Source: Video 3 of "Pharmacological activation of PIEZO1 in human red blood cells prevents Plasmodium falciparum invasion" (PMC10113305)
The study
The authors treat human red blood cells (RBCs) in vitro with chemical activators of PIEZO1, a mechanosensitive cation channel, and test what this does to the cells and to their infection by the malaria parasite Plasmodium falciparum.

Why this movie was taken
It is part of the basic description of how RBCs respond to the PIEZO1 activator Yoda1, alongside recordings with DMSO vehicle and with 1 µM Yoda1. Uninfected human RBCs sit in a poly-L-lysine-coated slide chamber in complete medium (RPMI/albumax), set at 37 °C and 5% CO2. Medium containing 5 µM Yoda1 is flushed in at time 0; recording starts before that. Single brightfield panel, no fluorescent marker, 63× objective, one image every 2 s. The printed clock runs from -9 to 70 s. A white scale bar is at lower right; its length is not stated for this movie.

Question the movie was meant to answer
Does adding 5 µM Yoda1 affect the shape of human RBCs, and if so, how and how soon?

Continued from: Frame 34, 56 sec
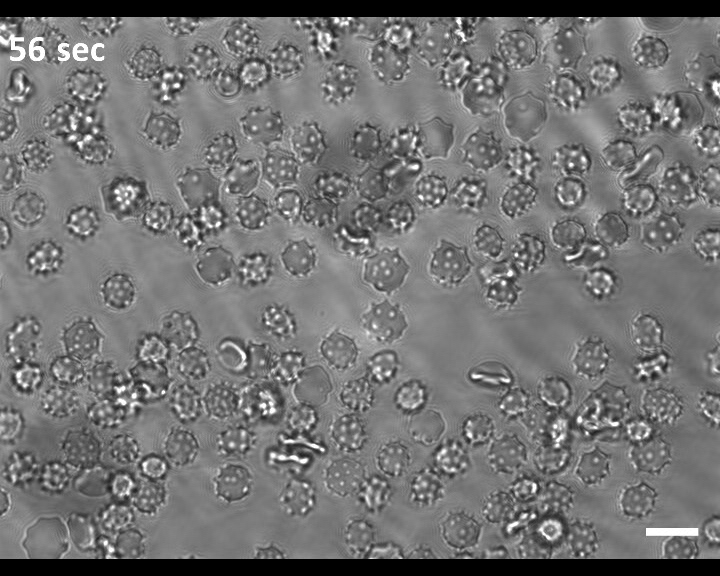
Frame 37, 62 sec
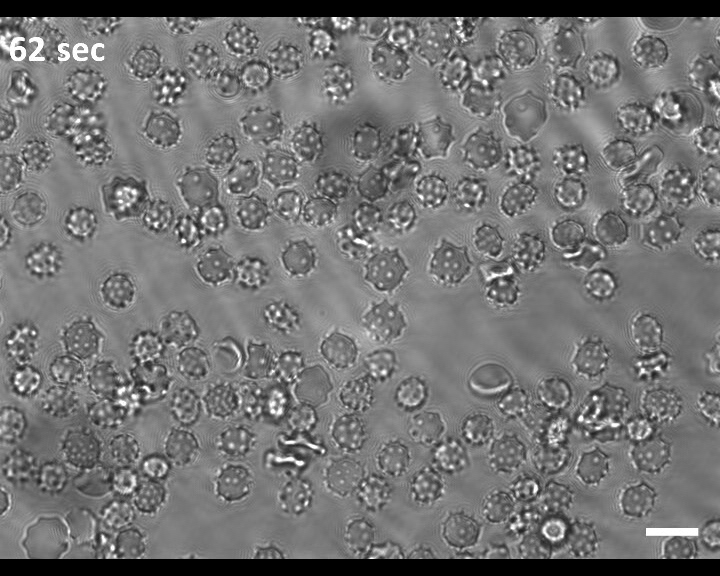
The last smooth red cells are now crossing into crenation, but late responders differ in pace. A rounded disc just right of lower centre, which until 58 s had only a faceted rim and a few dimples along one edge, gains its first bumps across the face by 60 s and is scalloped and more compact by 62 s, as abrupt as the early cells. Others are gradual: the angular disc above centre gains a single facial bump and some rim teeth, a disc at left-centre adds bumps to its face, and the central pair keeps shrinking by degrees. A slower rise in calcium, from fewer PIEZO1 channels or stronger pumping, could explain both a long delay and a drawn-out change, though calcium is not reported here.

Most advanced echinocytes hold their shape, without clear conversion to smooth spheres. The edge-on disc at right-centre opens into a broad, smooth cup from 60 s, so it is still flexible and uncrenated. The large lower-left disc remains bare-faced, with a toothed rim that does not deepen in these six seconds, so it appears held at an early stage rather than wholly resistant.

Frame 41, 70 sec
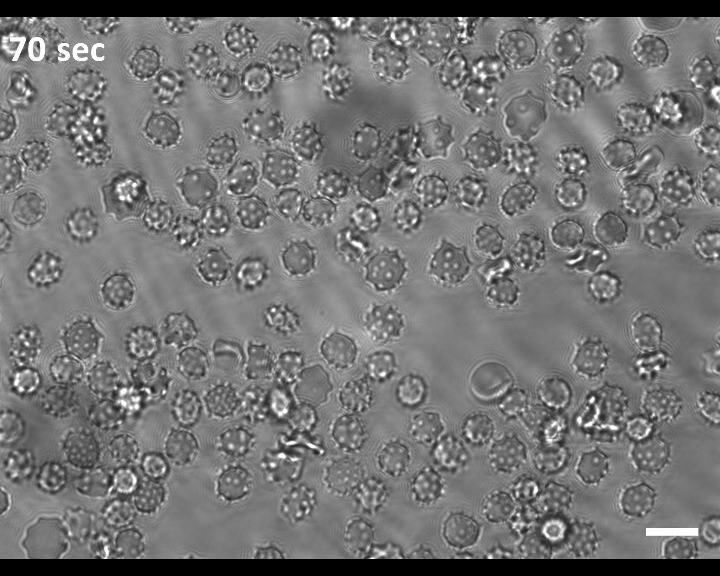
The red cells are nearing a crenated plateau: most established echinocytes keep their spicules, and change is confined to late responders. The folded cell touching the large lower-left disc opens out and then grows bumps by 68 s. The big disc at upper right adds rim teeth, and the left-hand crease of the bright pair at lower centre breaks into a knobbly body. The large lower-left disc itself hardly changes: it keeps the toothed rim and bare face it had at 62 s, so a disc can stay at this early stage.

A few cells still hold out. The smooth cup at right-centre opens into an almost round disc without clear spicules, so it remains flexible, perhaps with few active PIEZO1 channels or strong calcium pumping.

Overall, crenation is convincing from about 16 s and reaches most cells by 70 s, without general recovery or widespread conversion to smooth spheres. Persistent spicules suggest a sustained stimulus, probably calcium entry with Gardos-driven water loss, although neither is measured. Flushing alone is an unlikely cause: in the separate DMSO recording a similar flush bends the cells, yet they return to smooth discs and show no general crenation over 20 minutes.

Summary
Red cells keep their disc shape through a lipid bilayer tied to a spectrin skeleton, with more membrane than their volume needs. From -9 to 0 s most cells were smooth discs and a few were already scalloped. The flush bent and tipped loosely held cells, which sprang open by about 10 s; a second surge at 14 s folded some again and left many loose cells settling by 16 s. At 16 s some anchored cells were faceted or spiky. By 30 s many were echinocytes, and by 46 s most were. Cells went from faceted rim to scalloped rim to bumps across the face. Most then drew in: of 16 cells outlined throughout, 13 ended with a footprint between the spicules of about 45 to 80% of resting size, often losing a quarter within four to six seconds. A few still lacked spicules at 70 s. From other work, Yoda1 raises calcium and echinocyte number together (PMC10813235), and calcium can open Gardos channels so that KCl and water leave. That probably contributes here, but calcium, volume and leaflet balance were not measured.

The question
Yes: after 5 µM Yoda1, red cells change from smooth discs to spiny echinocytes. The first convincing changes appear at about 16 s, many cells have changed by 30 s, and nearly all by 70 s, with no general recovery. The frames at -9, 16, 30, 46 and 70 s show this. The movie clearly answers how shape changes and how soon, although flow and focus shifts obscure the time up to 14 s, so onset could be slightly earlier, and the time from drug arrival at each cell is uncertain. The cause is supported by the companion recordings. A similar DMSO flush bends cells into teardrops that relax, with no general crenation in 20 minutes; 1 µM Yoda1 crenates few cells by 70 s and leaves a mixed population at 20 minutes. PIEZO1 dependence still needs inhibition or PIEZO1-deficient cells.

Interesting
First, neighbours crenate at times from about 16 s to beyond 60 s. The spread is clear; its cause is a guess. Patch-clamp work finds only a handful of activatable PIEZO1 channels per cell on average and many non-responders (PMC10855361), which would fit, as would calcium pumping or cell age. Calcium imaging in single cells followed by age or PIEZO1 staining would test it.

Second, resting size does not predict delay. Some broad discs, including the central pair and the large lower-left cell, are slow, but other equally broad ones contract by 22 s and some small ones hardly change; across the 16 outlined cells there is no clear relation. Some loose cells that settled from 16 s are spiny by 30 s, yet others stay smooth much longer, so an adhesion effect is only a guess. Comparing suspended with attached cells, and density-sorted cells, would test it.

Third, crenation has steps. One central cell scalloped by 20 s, flattened to blunt corners by 24 s and crenated again by 40 s, and the lower-left disc kept a toothed rim and bare face from about 54 s. Shallow stages may thus be reversible or stable, whereas cells that draw in showed no return. Confidence is moderate because few cells show it. Longer 3D imaging with calcium and volume, with and without Gardos blockade, would separate water loss from membrane remodelling.

